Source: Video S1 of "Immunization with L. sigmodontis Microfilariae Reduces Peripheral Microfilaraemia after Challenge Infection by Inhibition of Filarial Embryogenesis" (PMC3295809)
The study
The authors inject BALB/c mice three times under the skin with first-stage larvae (microfilariae, Mf) of the filarial nematode Litomosoides sigmodontis mixed with the adjuvant alum, or with alum alone as control. They then infect the mice with infective larvae through mite bites, and test whether immunization affects the later infection, including the development of embryos inside adult female worms.

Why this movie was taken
It is the control half of a pair of live recordings of the uterus. One adult female worm, freshly isolated from the pleural space of an infected, alum-treated (not immunized) mouse about 70 days after infection, was placed on a slide and filmed through a microscope. No stain or fluorescent marker is mentioned for this recording. Single panel, no labels; scale and frame interval are not given. The paper sorts uterine contents into oocytes, divided eggs, pretzel stages and stretched Mf; nothing in the frames is labelled.

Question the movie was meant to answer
What embryonic stages are present in the uterus of a female worm from a control mouse, and does anything inside it move?

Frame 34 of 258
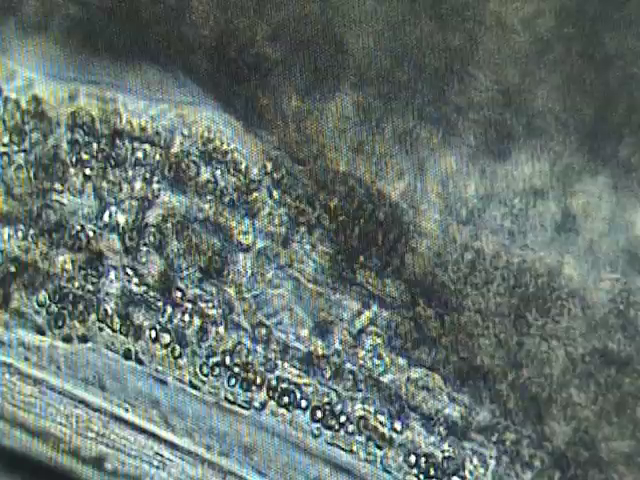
This adult female carries her brood internally: the body wall, made of cuticle, hypodermis and longitudinal muscle, encloses long uterine tubes that serve as an assembly line. In filarial worms generally, oocytes leave the ovary, are fertilized, and develop as they move along the uterus, from cleaving eggs to larvae folded like pretzels inside the eggshell. These then uncoil into stretched microfilariae, which leave through the vulva; in sheathed filariae the stretched eggshell is generally described as becoming the larval sheath. In BALB/c mice, worms mature and begin embryogenesis between about days 35 and 60, and microfilariae reach the blood from about day 55, though only in roughly 20% of male and 70% of female hosts (PMC7317388). A 70-day female is therefore old enough to carry stretched larvae, but is not certain to. The experiment asks whether immunizing the host against microfilariae disrupts this line, and this worm from an alum-only mouse sets the baseline.

Here the uterus appears densely filled. Its contents, visible by refraction alone, crowd up to a smooth, pale layer with lengthwise striations, probably the body wall. Small ring-like profiles line that margin; they could be eggs, curled embryos seen end-on, or droplets. Fine curved lines deeper in the mass are probably folds of coiled or stretched larvae. The focus is too shallow to stage individual embryos, and one frame cannot show whether any are moving.

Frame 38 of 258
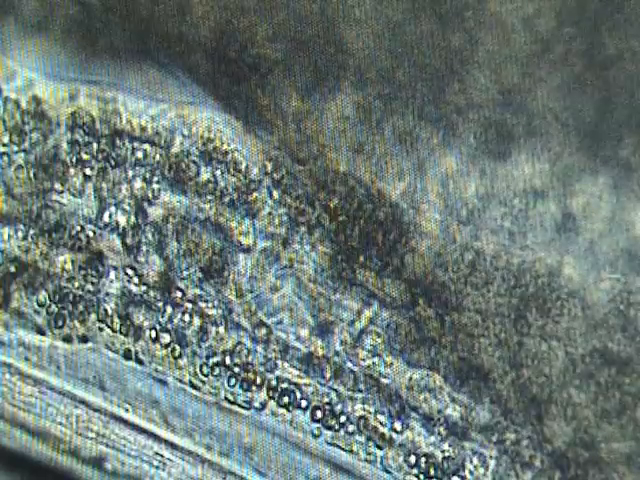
Something thread-like is shifting within the packed contents while its surroundings hold still, the first sign here that the brood is alive. In the paler pocket deeper in the mass, the fine curved lines rearrange over these few frames: a short wavy line fades and differently angled, crossing lines take its place. The ring-like profiles along the margin and the striated wall keep their positions and sharpness, so a contraction of the mother, a drift of the whole worm or a general focus change would not easily explain it.

The likeliest source is stretched microfilariae bending against one another in the uterus. Nematode larvae bend by contracting longitudinal muscle on one side of the body against internal pressure; crowding would limit them to writhing in place. No single larva can be traced end to end, so coiled larvae turning within their shells remain possible. The rings' stillness fits droplets or early eggs, but does not exclude resting embryos.

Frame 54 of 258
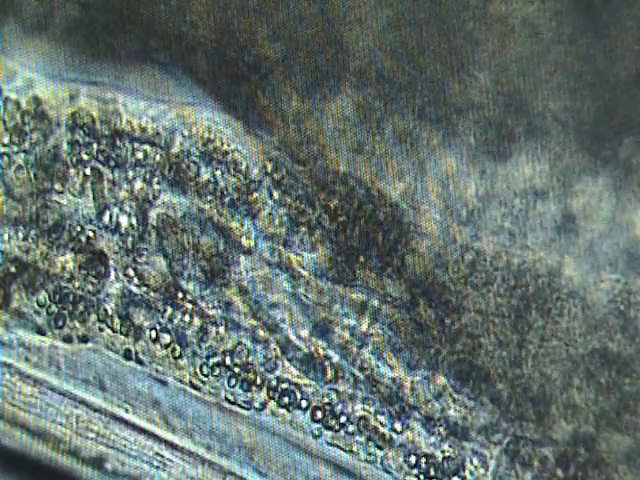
The contents of the paler pocket change shape while everything around them stays put, which fits larvae working their own muscles better than passive drift. The crossing, chevron-like lines give way to an arched border enclosing fine parallel lines, and the arch then flattens into long strands running obliquely along the pocket. The marginal rings and striated body wall stay fixed throughout, so the driving force is local and internal. The pauses between these changes carry no biology, because the recording repeats each image for several frames.

Long, smooth, roughly parallel strands strengthen the case for stretched microfilariae, which probably bend and then straighten alongside their neighbours, although no head or tail is visible. Because the pocket's outline also changes, from rounded to drawn out, the uterine wall may be contributing: in nematodes it can carry contractile cells that push the brood along. By the end, dark, short profiles in the mass on the far side of the pocket from the strands have also changed, hinting that activity is not confined to one site.

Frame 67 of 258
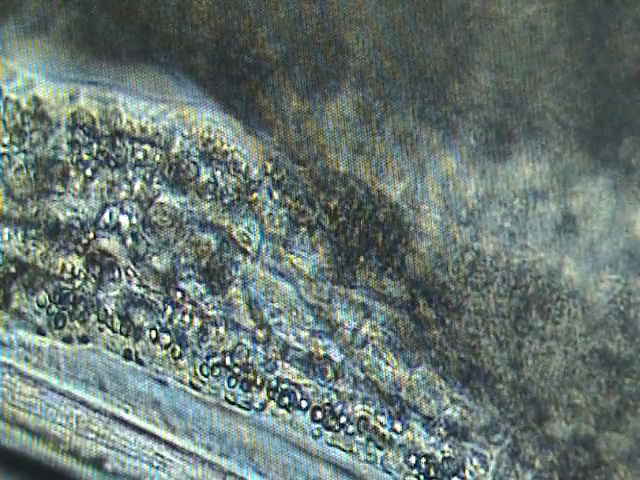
Movement now involves several sites in the brood at once, confirming the earlier hint that it was not confined to the pale pocket. An upright, round-ended profile disappears, a nearby dark, rounded profile gives way to a slanting bright-edged strand, and a large granular oval loses its crisp border. The strand then arches into a rounded cap, while across the oval a long dark line gains a curved, teardrop-like end. Opposite-shaped changes in separate places fit several larvae bending independently, probably rolling in and out of the focal plane, better than one passive shift.

As the oval's border is lost, a round body with concentric bands comes into view at its far end, between two and three times as wide as a marginal ring. Nested circles are what a coiled embryo, or a larva curled up and seen end-on, would show, so this is the first candidate for an earlier stage; an out-of-focus egg or droplet could also look banded.

The granular oval is wider than the strands and could be a tangle of larvae or a fold of uterus or gut, so wall contraction may still contribute. The marginal rings and body wall stay put.

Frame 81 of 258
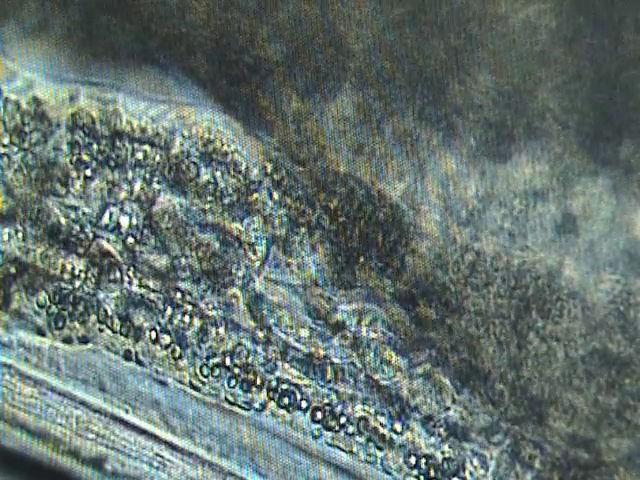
The contents of the paler pocket keep working against one another, and the activity now reaches its narrower end. After a brief hold, the long oblique strands there give way to a bright arch, which persists and becomes more rounded, with curved lines nested beneath it. Beside it, the sinuous edge first sharpens into a steep bend, then breaks up as a broader pale area takes its place. At the granular oval, the teardrop-like end opens into a thin, curved border.

Straight strands becoming tight curves fit stretched microfilariae flexing their body-wall muscles in confinement. The thin borders could equally be folds of the uterine wall, pushed by larvae or contracting themselves. Nothing is clearly carried along the pocket, so this looks more like writhing in place than transport toward the vulva.

The marginal rings still do not move beside this activity, which makes me favour droplets in or against the body wall over eggs loose among the larvae, though their identity remains unproven.

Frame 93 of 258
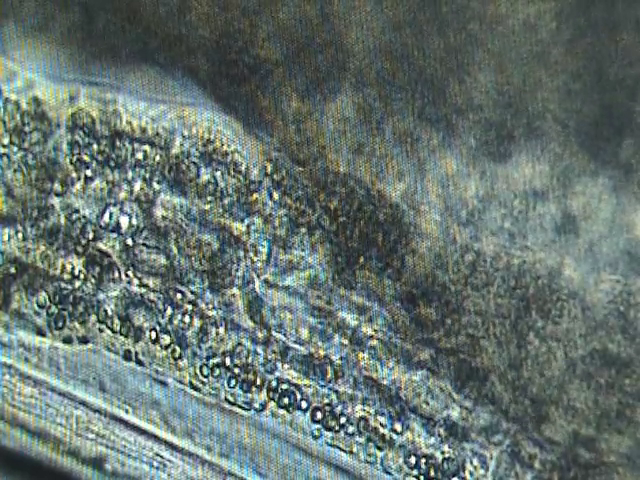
The arch at the narrow end of the pocket has now collapsed back towards oblique strands, so these structures bend and flatten reversibly in place. The arch drops to a lower profile in one quick step and then breaks into slanting streaks. At the tip, a rounded border becomes a longer, finely granular oval without clearly travelling. Repeated bending and straightening suits live stretched microfilariae, whose muscles probably contract on alternating sides, and it fits poorly with net transport.

One feature complicates that reading: several bright lines fan from a forked point at the pocket's wide end, which sharpens but stays put as the strands beyond it shift. Larvae need not share a fixed anchor, so some of these lines are probably uterine-wall folds, tugged by the brood or contracting themselves.

The far-side mass is also rearranging. A curved, bright-edged profile fades there, and the round concentric body dissolves into curved lines in the same step that lowers the arch. A coiled larva unrolling, or simply turning out of focus, would look like this, so its loss is not evidence of hatching. The marginal rings remain still.

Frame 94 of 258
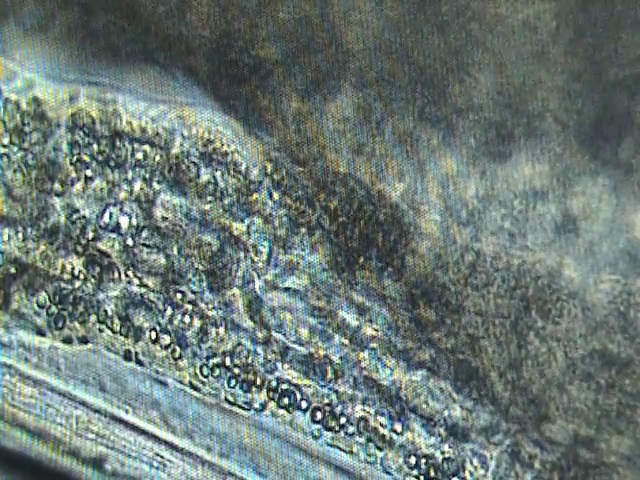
The brood makes a small, local movement within this single frame step. Just beyond the forked point, the long diffuse dark line is replaced by a short, arched one beneath a narrow bright wedge, and the upper strands of the pocket sharpen and shift a little. The forked point itself, the oblique strands farther down and the granular oval at the tip keep their places.

The movement continues the settling that followed the arch's collapse, with no sign of the arch springing back. A stretched microfilaria flexing slightly beside the fork, or a fold of uterine wall being tugged there, would look much the same at this size. The marginal rings and body wall are unchanged, so there is no sign of the mother contracting or of contents being carried along the uterus.

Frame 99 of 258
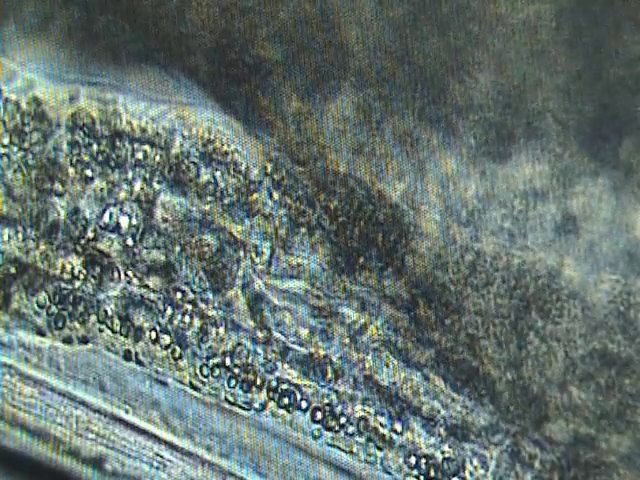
The brood has shifted again, and the pocket's contents now lie more nearly lengthwise. Nothing changes at first; then, in one step, the short hooked line at the fork gives way to two long, smooth branches, one running almost straight into the pocket and the other slanting below it. In the same step, the rounded border of the granular oval at the tip is lost in a longer, streaky band. The new arrangement then holds.

Stretched microfilariae straightening beside one another would produce this, but the fork's apex stays put while its branches change. That is what a tethered sheet would do, so I think these branches are more likely uterine-wall folds drawn taut, either by larvae pushing inside or by the wall's own contractile cells. A larva rolling into focus could look similar. The hold-step-hold pattern again suggests repeated video frames, so the movement's true speed cannot be read. The marginal rings and body wall remain fixed, which argues against the mother's body shifting.

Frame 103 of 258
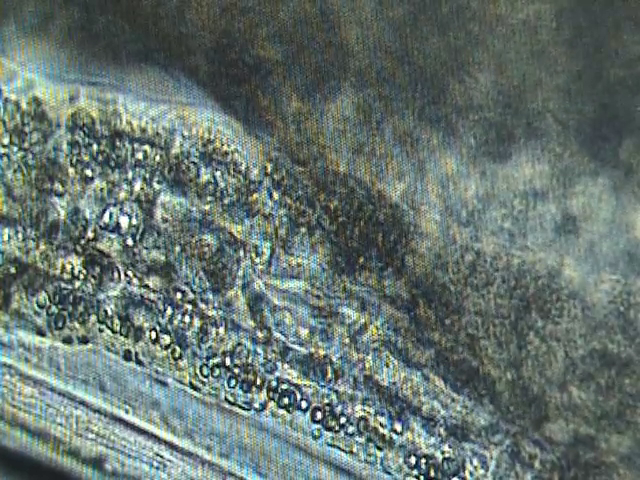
This interval says nothing new about the brood. The view repeats the image already seen: the fork keeps both of its long branches, the streaky band at the pocket's tip stays drawn out, and even the fine grain of the background is the same. No fresh moment has been recorded, so the stillness cannot be read as larvae resting, as sustained tension in uterine-wall folds, or as loss of activity.

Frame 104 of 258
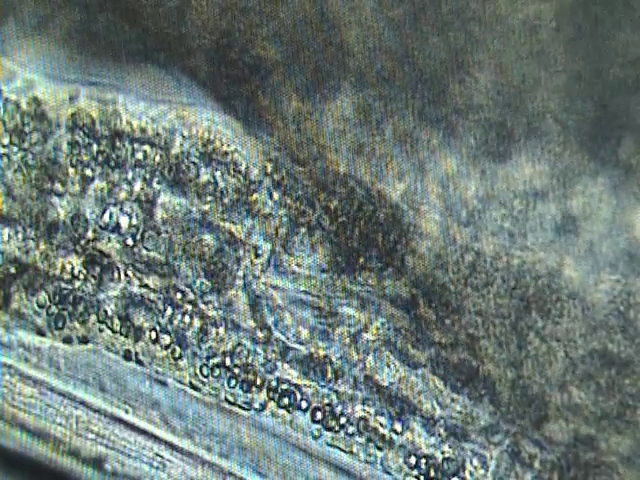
The structures at the pocket's wide end have rearranged in one step as a new image arrives. The fork's bright apex, sharp a frame ago, fades, and its two long branches give way to a fainter slanting edge with fine, nearly parallel lines below it. The short curved strand lower in the pocket persists, and the marginal rings stay equally crisp, so a general focus change or a shift of the mother does not explain this.

I earlier used the fork's fixed apex as evidence for a tethered uterine-wall fold; its dissolving now weakens that argument. The fork may instead have been a temporary crossing of stretched microfilariae, one of which has probably bent or rolled out of the focal plane. A wall fold slackening as the larvae beneath it move would look much the same. Nothing is seen to be carried along the uterus, so this remains local rearrangement, and no head or tail identifies a larva.

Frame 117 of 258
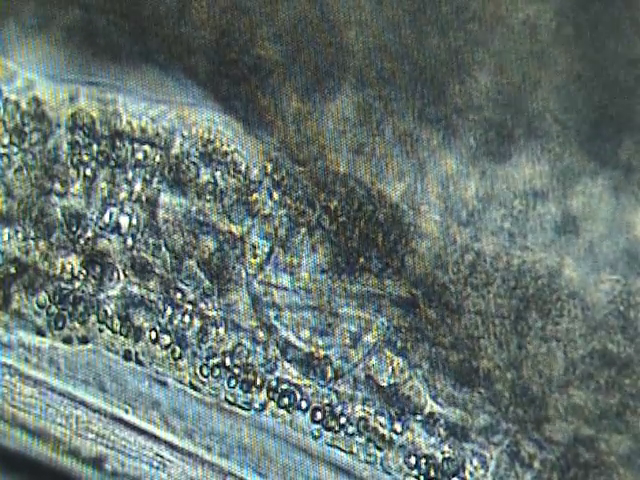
The brood is active again on both sides of the pocket's wide end, which fits several larvae bending independently. After a short hold, the dark lengthwise bands in the granular mass break up and a thin, slanting strand takes their place. Over the same few frames, the pocket's fine parallel lines become longer and more curved, and a straight oblique line appears across its narrower end. After another near-hold, the lines bow into a rounded, basket-like set of arcs. Stretched microfilariae curling against their neighbours, with some rolling into focus, would produce this, although no head or tail is visible.

The steep, curved edge between the mass and the pocket stays in place while the lines on both sides change. This edge, rather than the fork that dissolved, is now the better candidate for uterine wall, perhaps separating two loops of the tube. The edge, marginal rings and body wall hold still, so I see no contraction by the mother and no transport along the uterus.

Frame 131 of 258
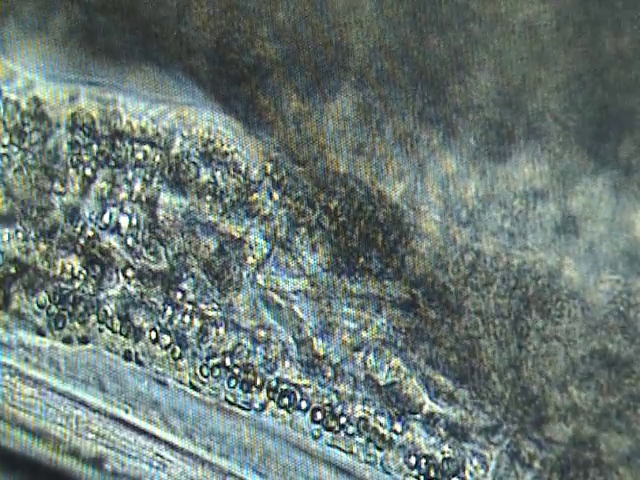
The brood has straightened again at the pocket's wide end, reversing the curling seen earlier. The basket of arcs holds at first and loosens slightly. It then gives way in one step to straighter strands slanting down from the edge of the granular mass, while the thin slanting strand inside that mass is replaced by dark lengthwise patches. After another hold, the strands shift once more, and a bright forked apex reappears near the site of the earlier fork. Stretched microfilariae unbending and rolling through focus remain the likeliest cause.

I proposed the steep curved edge as uterine wall because it stayed fixed, but its lower part has now broken into slanting strands; only a short hook at its upper end persists. The fork's return beside that hook revives the idea of a wall fold attached there, probably tugged by larvae, although recurrent crossing of larvae would look similar. The marginal rings and body wall stay still, and nothing is carried along the uterus.

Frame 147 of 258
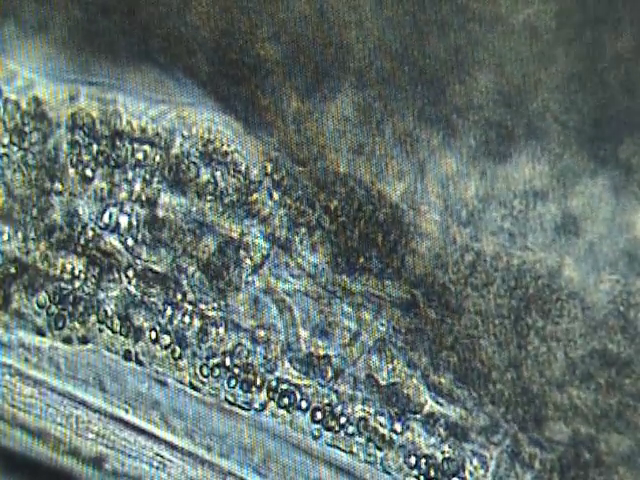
The brood now curls at one site while it uncurls at another, which suits separate larvae using their own muscles. At the pocket's wide end, a slanting strand first sharpens into a nearly straight, double-edged band and holds. It then bows in one step and tightens further into a smooth, downward-curving arc, as the fork's apex fades again. Farther back in the granular mass, a small nested curl rounds up slightly, then gives way to slanting lines in about the same step that the band bows.

The band keeps two roughly parallel edges as it bends, as expected of a cylindrical microfilaria bending against its internal pressure. It is the best larval candidate so far, though no head or tail is visible and a double-edged wall fold could look similar. The small curl may have been a coiled larva or a loop seen end-on; its loss cannot be called hatching, since it may simply have rolled out of focus.

The marginal rings and body wall stay fixed, and nothing is carried along the uterus.

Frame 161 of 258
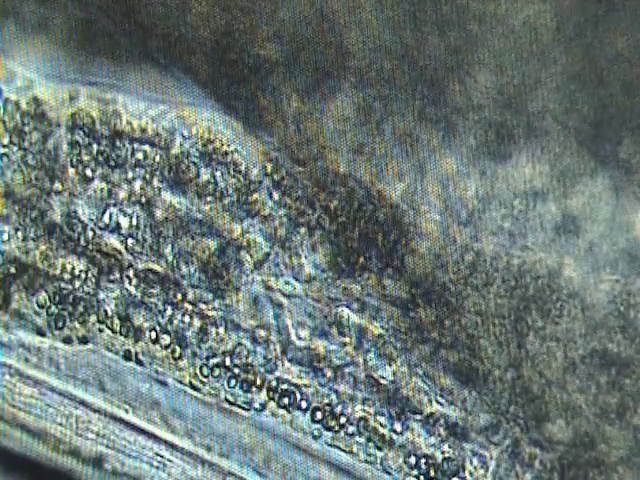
The brood bends again at two neighbouring sites, and a tight curl comes into view farther along the pocket. After a brief hold, the double-edged arc becomes, in one step, a straighter slanting line with a sharp kink at its lower end. In the same step, a bright hooked cap appears towards the pocket's narrow end, around a small dark centre. Both hold, then the cap steepens and narrows while the kinked line changes little.

The cap's later change, without a matching one in the line, suggests a separate moving body. It is probably a stretched microfilaria folding tightly or showing a rounded end, though a coiled embryo turning in its shell would look similar. I called the double-edged band the best larval candidate; its sharp kink weakens that, since a pressurized larva tends to curve smoothly, and a creased uterine-wall fold or two crossing larvae would fit as well. The marginal rings and body wall stay fixed, with no transport visible.

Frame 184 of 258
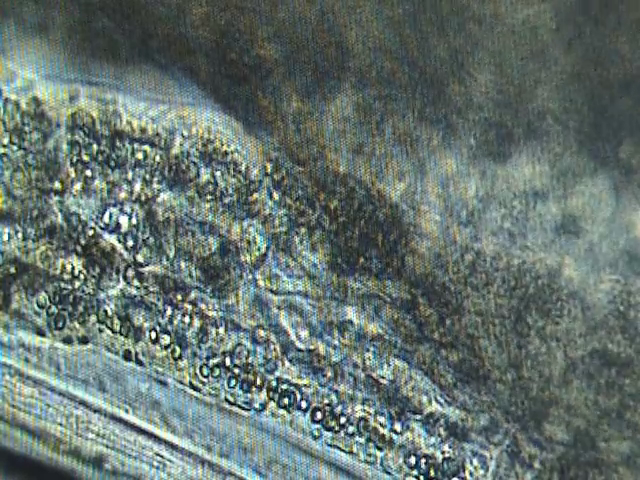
The brood keeps working at the pocket's narrow end, while the lines bounding its wide end shift more gradually. The hooked cap flattens towards a slant, swells into a broad arc with a rounded border continuing below it, then shrinks to a bright spot and is lost among slanting streaks. Reversing shape within such a small space fits a stretched microfilaria flexing and finally rolling out of focus; a coiled embryo turning in its shell remains possible.

Over the same interval, the kinked line stays near the fork and relaxes into a smooth, shallow wave, so its kink was not a permanent crease. Above it, a long, dark, wavy line sharpens and extends from the fork along the pocket. Two slower lines diverging from one place suggest uterine-wall folds, probably pushed by the larvae, although larvae lying alongside could look similar.

The marginal rings and body wall stay put, and the cap's loss is not evidence of transport.

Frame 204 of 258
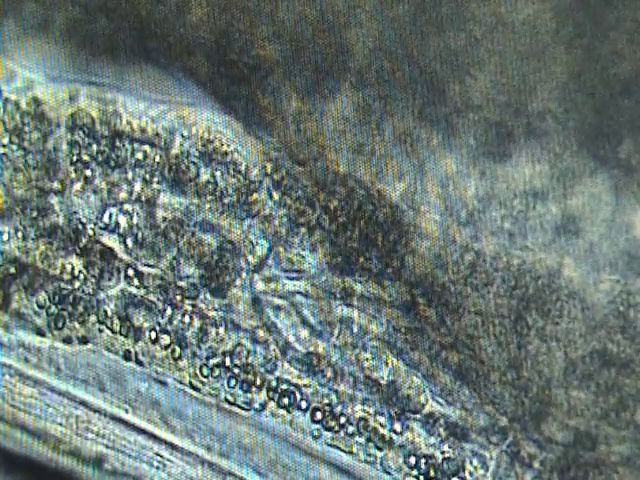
The brood moves mildly at first, then rearranges more sharply at the pocket's wide end. The dark wavy line from the fork straightens a little and the strands below it fan more clearly from the same point, after which the arrangement nearly holds. By the last frame, a short, straight, dark-edged profile has appeared just above the fork, the wavy line is less distinct, and the bright band below looks more like a narrow leaf. Near the pocket's narrow end, a small rounded border with a bright streak beside it has also come into view.

The fork kept its place while its strands changed, which again favours uterine-wall folds converging on an attachment, probably pushed by larvae. The new dark-edged profile, absent a few frames earlier, could be part of a stretched microfilaria rolling into focus or a freshly creased fold; it is too short to tell. The marginal rings and body wall stay fixed, so the activity remains local, without visible transport.

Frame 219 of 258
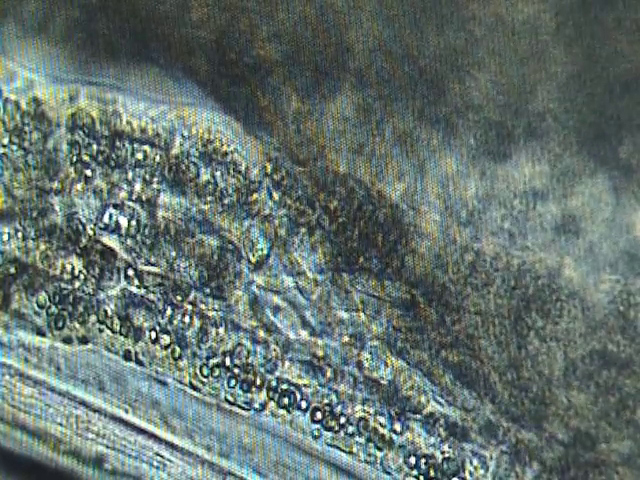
The brood makes two quick rearrangements at the pocket's wide end, with near-holds before and between them. In the first, the leaf-like band below the fork gives way to a broad bowl, its thin bright rim sweeping up on the far side, while a small bright curl replaces the short dark-edged profile above. In the second, the rim fades, the band running along the pocket from the fork is lost, and a narrow, pointed loop with slanting lines remains. Simultaneously, a thin arched line sharpens along the granular mass and meets the hook.

A rim that bends smoothly and then vanishes suits a stretched microfilaria curling against its neighbours and rolling out of focus, although a wall fold pushed outward would look similar. The small curl could be a bending larva or a coiled one seen end-on.

The fork's second breakup weakens my last argument for wall folds anchored there; the hook is the more persistent landmark. The marginal rings and body wall stay fixed, with no visible transport.

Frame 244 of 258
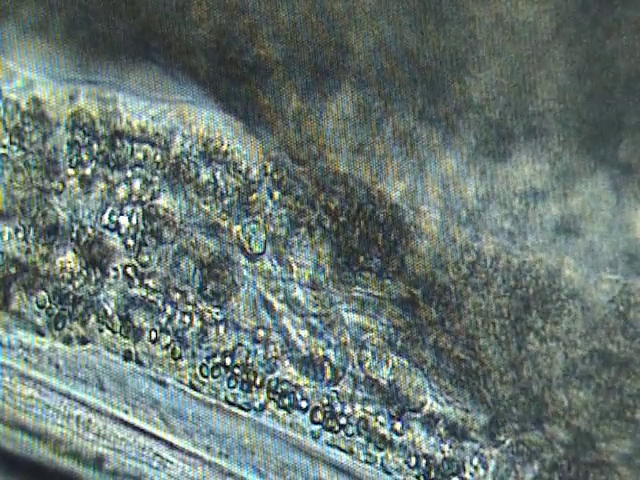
The brood rearranges on both sides of the hook, again in steps. The arch along the granular mass gives way to a straighter band reaching the hook, and a short bright rod deeper in the mass vanishes. Meanwhile the pocket's pointed loop opens into slanting strands. Stretched microfilariae uncurling in the pocket, while others roll out of focus, would explain this. In the last step the bright oblique streak deep in the mass is also lost, faint rounded outlines take its place, and the strands straighten below the hook. The rounded outlines could be coiled larvae or loops seen end-on, but are too indistinct to stage.

That last step is weaker evidence than the earlier ones: the marginal rings and body wall, steady until then, also change slightly, so a small shift of focus probably helped hide the streak and reveal the outlines.

The hook now looks like the blunt lower end of a small oval with a granular interior, roughly twice as wide as a marginal ring. I treated it as a uterine-wall landmark, but that outline suits an egg or a coiled embryo better; a droplet or a rounded wall fold remains possible. I see no transport along the uterus.

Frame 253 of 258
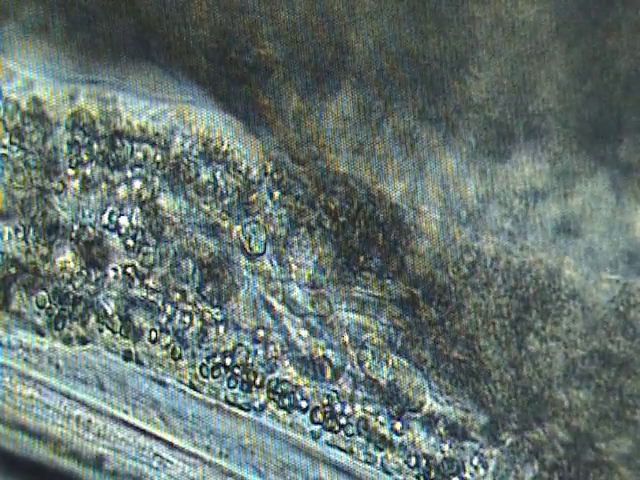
The brood makes one small, local rearrangement just below the hook. The upper part of the straight strands partly gives way to a short curved border with faint rounded outlines beside it, while the lower strands still slant along the pocket. A stretched microfilaria bending back on itself, or a coiled larva rolling into focus, would look like this, and so would a buckling fold of uterine wall. The outlines are too faint to stage. The stillness before this change is only a repeated image, so it does not show the larvae resting.

The hook's U-shaped end stays fixed and sharp beside this change, so it is not simply a piece of the moving strands; a resting egg or embryo, a droplet or a wall fold all remain possible. The faint rounded outlines in the granular mass also persist. The marginal rings and body wall hold still over this interval, with no visible transport.

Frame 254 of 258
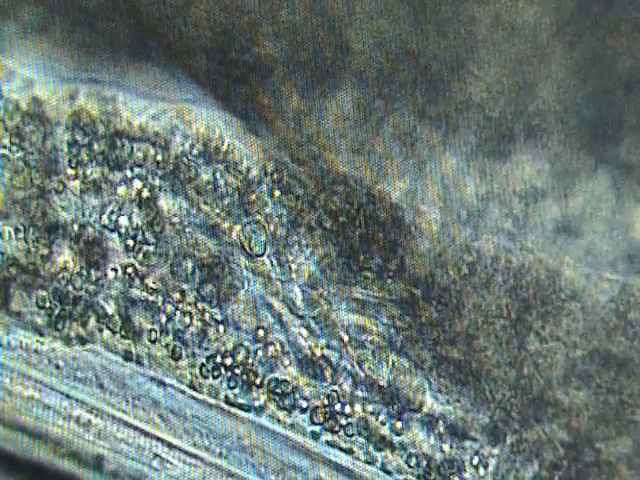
The brood rearranges again within a single frame step, at the same spot just below the hook, but this time the focus appears to shift too. The short curved border and its faint rounded outlines give way to a steeper, narrower profile: a dark-edged line slants down from near the hook and curls slightly at its lower end, with a bright sliver beside it. The strands farther down keep their slant and look a little more continuous.

The marginal rings and body wall also change in this step, though less than the strands, and the two margins of the worm move very slightly apart. A turn of focus would do this, as would a slight flattening of the worm. Part of the change below the hook may therefore be a new optical level rather than movement, and the rounded outlines cannot be called fleeting or lasting. The larger change among the strands still fits a stretched microfilaria straightening, or a uterine-wall fold pulled tight; no head or tail settles it.

The hook's U-shaped end keeps its place, consistent with a resting egg, embryo, droplet or fixed fold. Nothing is seen to be carried along the uterus.

